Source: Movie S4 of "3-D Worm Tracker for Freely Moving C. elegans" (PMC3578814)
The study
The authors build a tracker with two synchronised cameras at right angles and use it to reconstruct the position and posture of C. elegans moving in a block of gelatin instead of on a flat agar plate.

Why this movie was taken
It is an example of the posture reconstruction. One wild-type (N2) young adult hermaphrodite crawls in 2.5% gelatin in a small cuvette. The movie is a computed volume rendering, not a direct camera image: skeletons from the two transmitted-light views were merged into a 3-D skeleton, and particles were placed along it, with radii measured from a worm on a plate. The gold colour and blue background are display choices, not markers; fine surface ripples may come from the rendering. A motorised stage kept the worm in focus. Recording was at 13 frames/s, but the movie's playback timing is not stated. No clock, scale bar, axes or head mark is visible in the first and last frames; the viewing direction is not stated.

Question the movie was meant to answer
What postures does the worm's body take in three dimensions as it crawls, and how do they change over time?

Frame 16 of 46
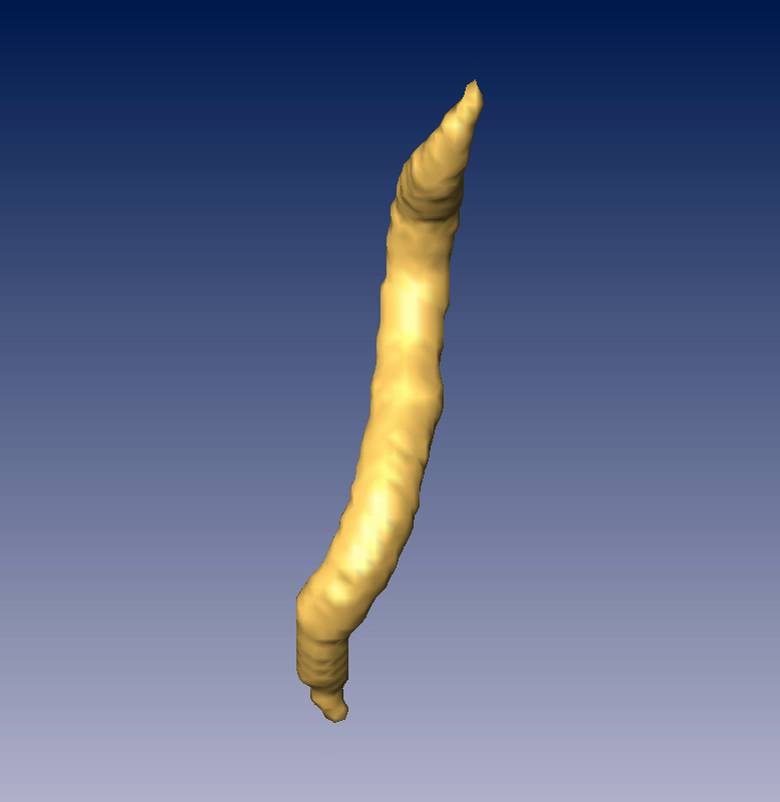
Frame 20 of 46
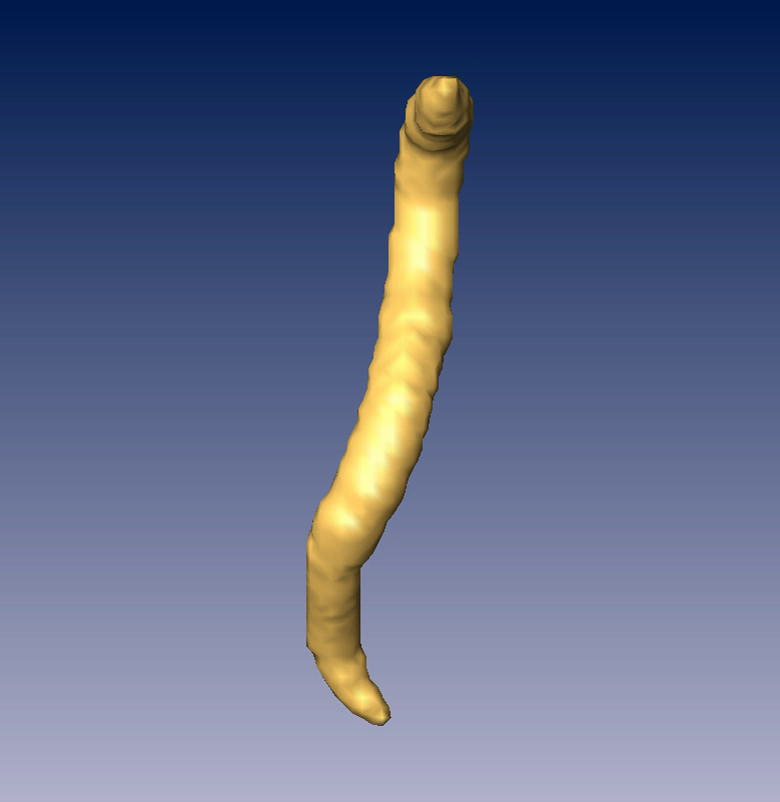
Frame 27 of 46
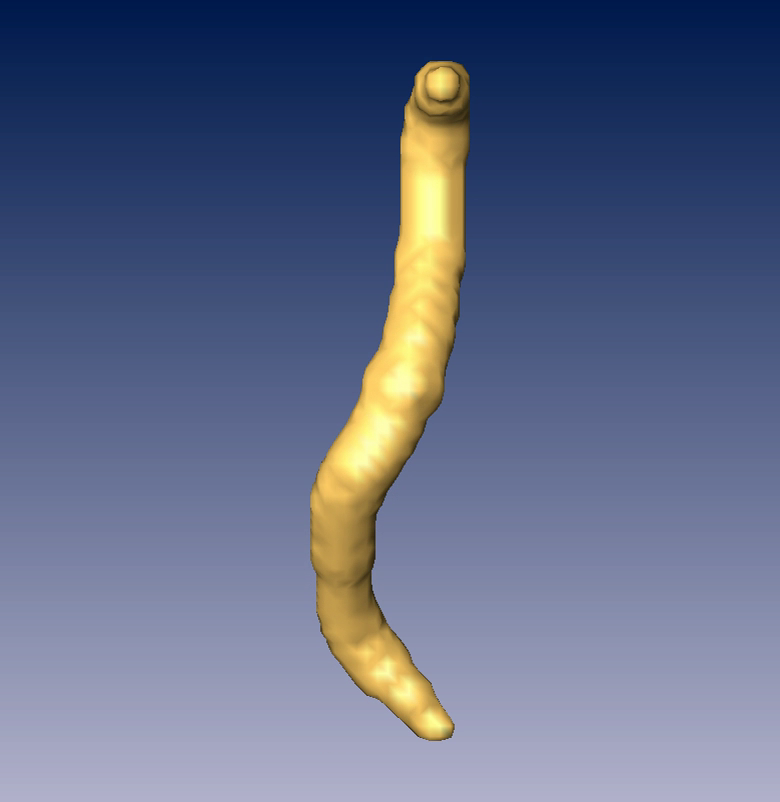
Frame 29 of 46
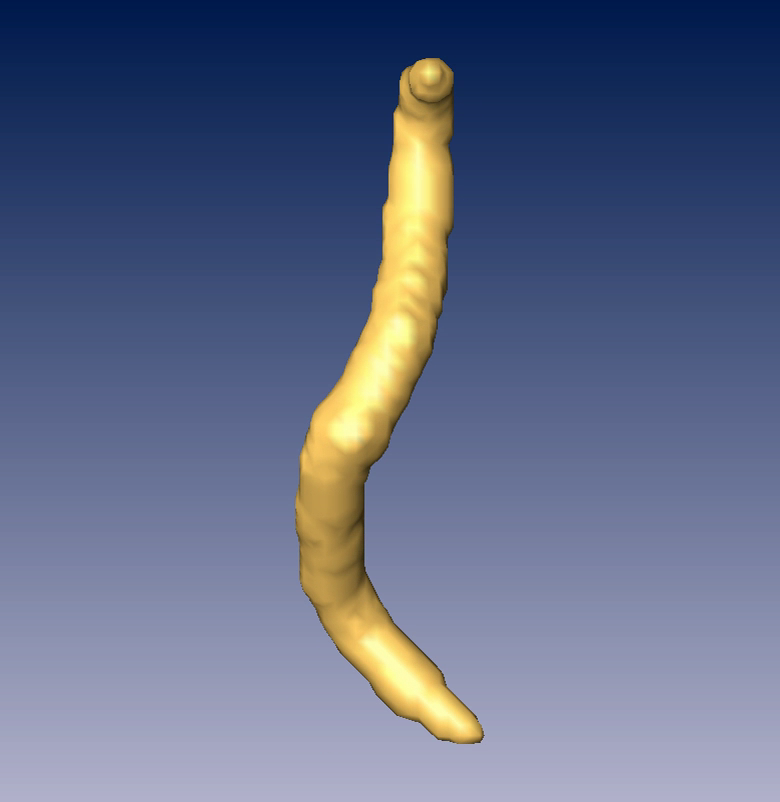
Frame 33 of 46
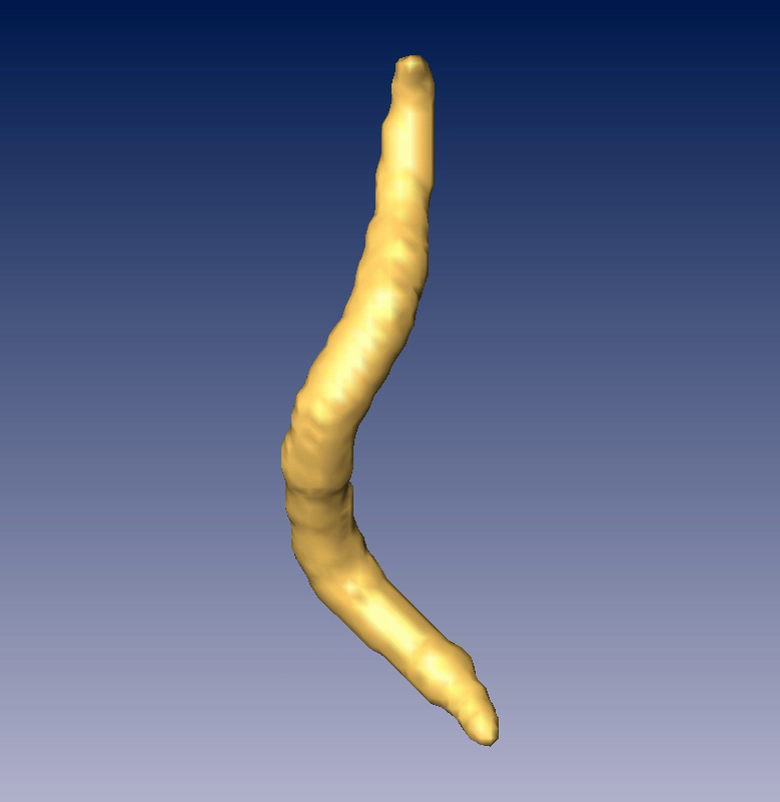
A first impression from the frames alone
A one-sided helical segment: depth slope peaks at the apex of one sideways bend but not at the next. Frames: the shaded, steeper zone coincides with the upright segment at the apex of one sideways bend and travels with it (frames 16, 20, 29, 33, 38, 43, 46). The leaning segments on either side are bright. The following, opposite bend has an equally upright apex in the neck at frames 42-46, but it is bright. Inference: steep depth slope where sideways slope is near zero is the quarter-cycle offset of a helix, so this half-wave looks helical and the next one nearly flat. The shaded bend formed while the head passed through depth, and the bright one formed during the flatter swing, so the head's path may be copied down the body. Shading gives slope magnitude but not its sign, and lighting is not documented.

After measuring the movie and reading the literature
Worm's bending plane turns as it crawls
In this one movie of one worm crawling through gelatin, the bends shift from one plane to another. The paper already says this, and the "one-sided helix" read from the shading is not established.

The tests the helix claim needs, signed torsion kymographs from the original skeletons and a perpendicular rendering, could not be run. What follows is one worm, one movie and two successive bends.

A worm on agar bends in one plane. In gelatin it need not. The first reader saw a dark, steep zone riding on the apex of one sideways bend while the next apex, in the neck, was bright. That is in the pixels. The dark zone forms at the head at about frame 14 and stays close to the zero-slope point, which moves from 0.26 to 0.58 of projected length between frames 24 and 46. Green value there is 137-167, against 252-253 at the neck apex. Ten of 46 frames are repeats.

The step to a helix is weak. Movie S4 is the Y-Z view of Fig 4A, whose X-Z view shows the hidden depth. At 0 s the combined views give an almost planar wave seen nearly edge-on, with depth tilts of +65, -28 and +54 degrees, and the movie already has one-sided dark bands then. A sloping body axis can therefore darken alternate half-waves without a helix.

At 1 s the posture is non-planar: bend direction turns from about -30 to 123 degrees between two bends. The shaded apex is steep, 46-52 degrees, but rotation centred on it is indistinguishable from zero: -8 to -16 (SD 24-31) or +27 (SD 28). At 2 s the midbody apex may carry rotation, +36 to +75 (SD 25-33).

The neck bend is unsettled, and some results go against the first reader. Aligned end to end, the neck tilts 30 degrees in depth and rotates the other way: -65 (SD 20) or -99 (SD 19). That also disagrees with the authors' "almost one plane". Shifting one view by 0.08-0.10 of body height leaves 14-9 degrees and almost no rotation, but that shift was chosen partly from shading, and the best shift differs between time points. Agreement of shading with depth is good at 0 and 1 s (best rho -0.60 to -0.85) and poor at 2 s (-0.25 and -0.43).

The paper describes the core event: one plane at 0 s, the anterior bend leaving it at 1 s, almost another plane at 2 s. Fig 5C shows bend direction passing from head to tail, though not stated to be this worm. Torsion was not found in the text searched.

Verdict: the shading pattern is real, the change of bending plane is in the source paper, and the helix contrast cannot be decided here. Cause and path copying are untested.

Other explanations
1. A helical half-wave followed by a flat one, the first reader's claim (about 20%; rests on 2 half-waves of 1 worm). For: non-planar at 1 s; rotation at the midbody apex at 2 s of +36 to +75 deg per 0.24 body length (SD 25-33, shifts 0-0.1); at shifts of 0.08-0.10 the neck tilt falls to 14-9 deg and rotation to -11 to +3. Against: rotation at the shaded apex at 1 s is -8 to -16 (SD 24-31) or +27 (SD 28), not different from zero and of unstable sign.

2. Turns of opposite handedness in both bends (about 10%). For: unshifted 2 s gives +48 (SD 25) and -65 (SD 20) in a check, and +60 (SD 35) and -99 (SD 19) in a check. Against: it needs 30 deg neck tilt where the movie is brightest, and unshifted slope magnitude is uncorrelated with brightness at 2 s (rho 0.04-0.07).

3. One-sided shading as an effect of a sloping body axis (about 80% that it contributes). The nearly planar 0 s wave has tilts of +65, -28 and +54 deg, and matching frames already have dark bands separated by bright stretches.

4. Render or lighting alone (about 7%). Against: brightness falls with slope in the X-Z view at 0 s (best rho -0.60, -0.82, -0.85 for frames 15, 16, 17) and 1 s (-0.70, -0.72). For: at 2 s the best is only -0.43 (frame 46) and -0.25 (frame 45), and the best shift differs between panels (0 to 0.14).

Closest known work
PMC3578814 (source; opened): same worm, same change of bending plane, and tailward propagation of bend direction in general. It lacks signed torsion and the phase between depth and sideways slope. Those are what would be new, and I could not establish them.

PMC6040744 (passages read): light-field 3-D posture of dpy-10 and dpy-13 mutants with a non-planar deviation score. Same idea of non-planar posture; no torsion along the body in the passages returned.

PMC3391229 (not opened; abstract opening): curvature generated in the head and passed backward. Not checked for 3-D.

Work on 3-D roll manoeuvres (Bilbao and colleagues) is recalled from memory and did not come up in checks or 35; a lead only.

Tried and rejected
Depth sign from occlusion alone: dropped in favour of the X-Z view in Fig 4A.

Exact frame match for 0 s: rejected; frames 14-18 fit almost equally well.

Shading against X-Z slope without a shift: rho -0.13 at 0 s (frame 15), -0.58 at 1 s, +0.07 at 2 s. Without a shift, frame 15 is bright (green 252-253) where the X-Z view says 49-54 deg. Shifting improves all panels, but the best shift is 0-0.08 (0 s), 0.04-0.06 (1 s) and 0.10-0.14 (2 s), so no single alignment was found. Its cause is unknown: oblique view, perspective and panel scaling are possible.

A firm torsion value: rejected. Points were digitised by hand from a small JPEG; size and sign depend on registration, and the two runs differ. The shift was chosen partly from shading, so it cannot independently confirm shading at 2 s. PCA planarity was not recomputed with a shift.

